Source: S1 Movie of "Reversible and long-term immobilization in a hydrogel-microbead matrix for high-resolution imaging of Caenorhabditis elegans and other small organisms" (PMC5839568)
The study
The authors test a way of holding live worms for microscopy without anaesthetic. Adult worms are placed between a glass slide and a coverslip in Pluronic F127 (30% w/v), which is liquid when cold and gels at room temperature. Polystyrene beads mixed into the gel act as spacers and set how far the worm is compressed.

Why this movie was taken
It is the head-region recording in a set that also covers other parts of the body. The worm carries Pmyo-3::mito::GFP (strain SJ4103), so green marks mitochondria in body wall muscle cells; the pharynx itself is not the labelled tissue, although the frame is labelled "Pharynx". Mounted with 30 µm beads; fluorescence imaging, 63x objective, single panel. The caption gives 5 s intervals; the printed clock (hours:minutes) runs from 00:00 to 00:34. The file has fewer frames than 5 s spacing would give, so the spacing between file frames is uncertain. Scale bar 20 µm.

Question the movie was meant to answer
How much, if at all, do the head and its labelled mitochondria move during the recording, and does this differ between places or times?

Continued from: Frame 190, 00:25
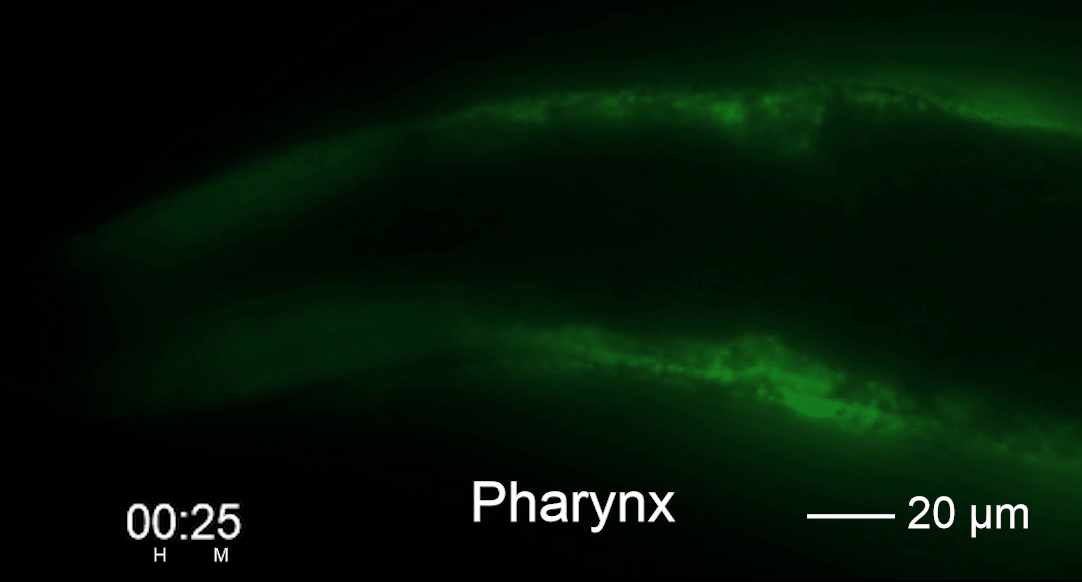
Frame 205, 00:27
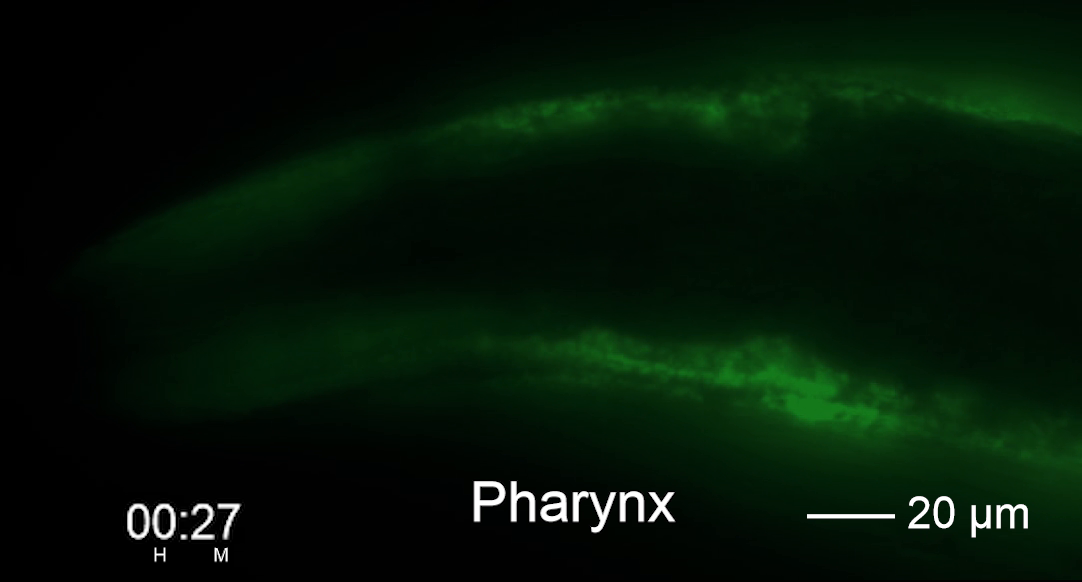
The head probes forward in several quick darts and then withdraws sharply, ending with its two muscle bands displaced unequally. The faint anterior limit jumps forward about 3–5 µm within a frame three times between 00:25 and 00:27, slipping back between jumps. At 00:27 it then retreats roughly 7–8 µm in two frames, ending 2–5 µm behind where it began. The thickened band's bulge goes forward by 1–2 µm and returns with that withdrawal, ending slightly back. A backward pull this quick, shared by tip and bulge, fits contraction of anterior muscle better than gel creep.

The convex-side mitochondrial clumps do not go back with them. They creep on toward the presumed nose, about 4 µm in total. A rigid head or drifting stage could not do this, so shear, roll or shortening of the tissue between clumps and tip must accompany the sliding. The convex edge near the nose also ends about 2 µm inward, which a weak bend toward the concave side could produce, though roll or withdrawal of the taper could too.

As the tip withdraws, mitochondria in the forward part of the thickened band sharpen abruptly along its inner margin, while those around the probable nucleus become less distinct. Convex-side mitochondria nearer the nose sharpen as well. These joint changes again suggest tilt through the muscle rather than mitochondrial movement.

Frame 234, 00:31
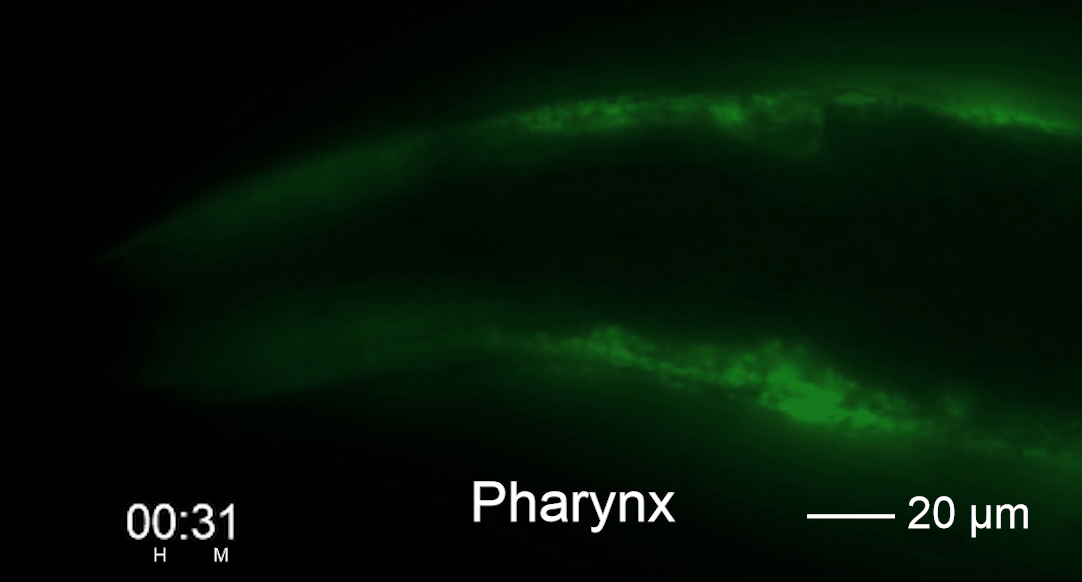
The nose makes some of its largest darts so far. At 00:28 the faint tip jumps forward about 9 µm in one frame and slides back over the next few. Further forward darts of about 4–10 µm follow at about 00:28, 00:30 and 00:31, each undone within about a minute, and the tip finally rests 5–6 µm behind its starting position. The sharp advance and slower return suggest that tension in anterior muscle lets go suddenly and then rebuilds; elastic slip of the gel could add to it. Gel creep or stage drift alone could not.

The bands respond unequally. With the first dart the thickened band's bulge jumps 3 µm forward while convex-side mitochondrial clumps shift about 1–2 µm the other way, which fits roll or a brief weak bend. The bulge returns, eases forward again around 00:29, and moves back from 00:30 to end 1–2 µm behind. The convex-side clumps slip back by about 3–4 µm overall, and those nearer the nose by more, undoing their forward creep at 00:27.

Both edges near the nose end inward by a few micrometres, the concave edge most, as expected when a narrower part of the taper is drawn back; slight straightening or roll could contribute. With the late withdrawal, convex-side mitochondria sharpen while the dense patch opposite broadens, consistent with tilt through the muscle. No full bend cycle appears.

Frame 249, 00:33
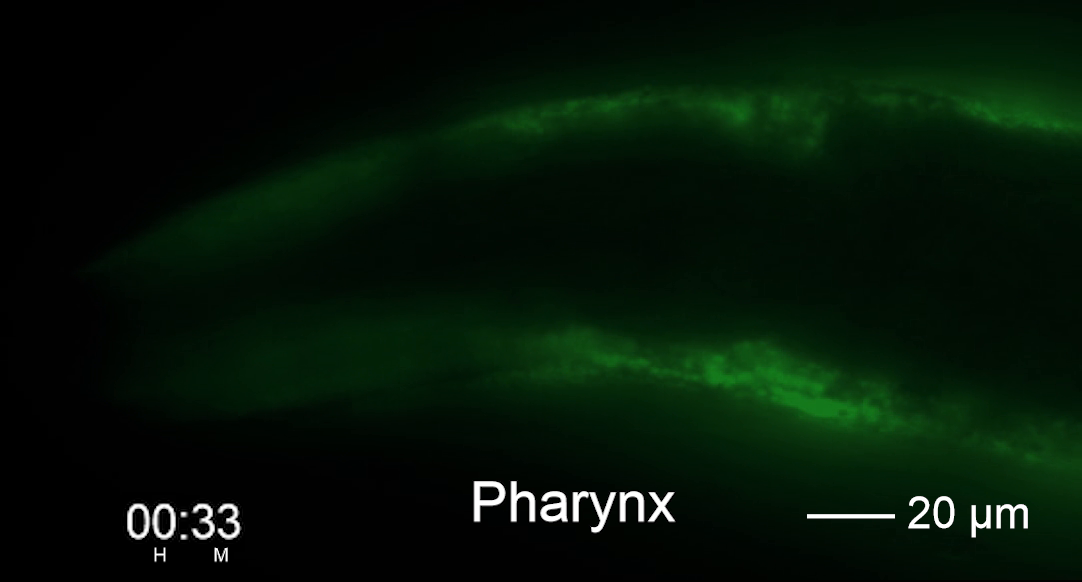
The nose makes two more forward swings within the gel, and the thickened muscle band follows each by a smaller amount. First, over about three frames near 00:32, the tip advances about 6–8 µm and the band's mitochondrial clumps about 2 µm. Both then return slowly during 00:32 and into 00:33. At 00:33 the tip darts forward about 9 µm in a single frame; it holds most of that gain, ending about 4 µm ahead, and the band continues on to end about 4 µm ahead too. The slow return and abrupt advance repeat the earlier pattern of gradual withdrawal and sudden release.

Mitochondria in the convex-side muscle end within about 2 µm of where they began. They are not still between: during the first swing they jump about 3 µm toward the nose in one frame, and those near the inward projection return in the next. Stage drift or rigid sliding alone cannot explain this.

The concave edge near the nose ends 3–4 µm outward and the convex edge shifts up to about 2 µm inward, so the tip leans slightly toward the concave side. A weak bend is therefore plausible, perhaps with local muscle shortening and elastic return, but roll could contribute and no full bend cycle is established.

During the second advance, the dense patch narrows and splits into separate streaks, while convex-side mitochondria nearer the nose blur. This again suggests tilt rather than mitochondrial remodelling.

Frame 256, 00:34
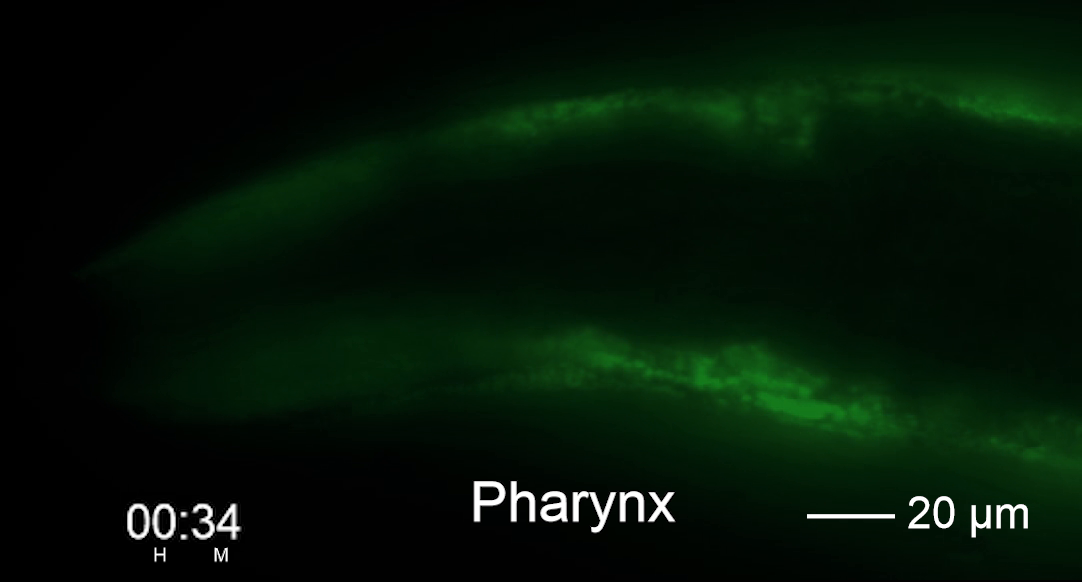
The head darts forward once more within the gel, then its tip slips back. After an almost still start, one frame at 00:34 carries the faint tip about 6–9 µm forward and the convex-side mitochondria, including the inward-projecting group, about 3 µm, with the thickened band's bulge following by about 2–3 µm. Both bands and the tip take part at once, so the whole anterior head moves, the tip most. The bulge then holds, the convex-side clumps waver and return about 1 µm, but the tip loses nearly all of its gain within half a minute. This unequal return is not stage drift; renewed shortening of anterior muscle, elastic gel recoil or slight roll could cause it. Late on, grains along the thickened band's outer margin sharpen while convex-side mitochondria soften, again fitting tilt rather than remodelling.

Over the recording, the muscles stay in view and make excursions of a few micrometres, often unequal between bands, while the tip gradually withdraws. From about 00:15 abrupt forward darts of the tip, some reaching 9–10 µm, punctuate that withdrawal. Muscle activity against compliant gel is the likeliest driver, but is unproven. The mount restrains the head without immobilising it, so individual mitochondria cannot be followed without correcting for motion and focus.

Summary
Body wall muscles, marked by GFP in their mitochondria, bend the C. elegans head. Bead-set compression and gelled Pluronic oppose that force without silencing nerve or muscle. From 00:00 to 00:14 the muscles crept away from the presumed nose, mostly before 00:10. The convex-side clumps shifted roughly 12–15 µm, but the thickened opposite band only about 5 µm net, easing forward again after 00:10.

Quick jerks were already present, such as a one-frame 3 µm lurch of the convex side at 00:08. From about 00:15, as the tip came into view, it showed a repeated pattern: slow withdrawal, then a forward dart within a single frame. Clear darts came at 00:18, 00:19, 00:22 and 00:24, and more often after 00:25, reaching about 9–10 µm at 00:28–00:34. The bands moved less, often at different times, indicating roll, shear or weak bending. By 00:34 the convex-side clumps had moved forward about 4–9 µm from their 00:14 position, whereas the tip lay about 15 µm behind its own. No full bend cycle appeared. Mitochondrial patches repeatedly blurred and resolved, probably because the muscle tilted through focus. Muscle activity against elastic gel is a plausible but unproven driver.

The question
Partly answered. The head is restrained but not immobile. Most muscle excursions span 2–6 µm, but they add up: convex-side clumps end roughly 3–9 µm behind their start, depending on the landmark. Movement differs by place: the tip moves most, and the thickened band least before 00:14. In the authors' companion recording of the mid-region, muscle landmarks stay within about a quarter of a micrometre, so the same mount held that region far better. Movement also differs by time, with mainly backward creep before 00:14, reversals afterward, and larger, more frequent tip darts after 00:25. Blur makes tip positions approximate, but the darts are clear. Roll and true deformation cannot be fully separated. By the printed clock file frames are about 8 s apart, so the darts' true speed is unresolved and shorter twitches could be missed. Pharyngeal pumping cannot be judged.

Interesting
The tip's slow withdrawal and sudden forward dart form a sawtooth. Muscle can only shorten, so this could be bilateral tension that builds and then lets go. One candidate is the defecation programme, which in well-fed worms contracts dorsal and ventral anterior muscles together every 50–60 s (PMC4657007). Late darts mostly come 30–80 s apart, but they show no reliable rhythm. Confidence is high for the sawtooth and low for this cause. Faster imaging of the whole worm, with intestinal and muscle calcium reporters, would test it.

The head may also slowly shorten or curl. Between 00:14 and 00:27 the tip comes about 20–25 µm closer to the convex-side clumps and moves toward the concave side, then largely keeps that posture. Sustained muscle tone could do this; roll or tilt could mimic it. Confidence is moderate for the posture change and low for its cause. Paralysed worms in the same gel would help.

Many mitochondria look granular or clumped rather than as the tubular network reported for this tissue in other work (PMC3969280). They may be belly mitochondria seen through blur, or mitochondria fragmented by age, compression or low oxygen. Confidence in stress is low. Confocal stacks before, during and after mounting, with a membrane-potential dye, would distinguish them.

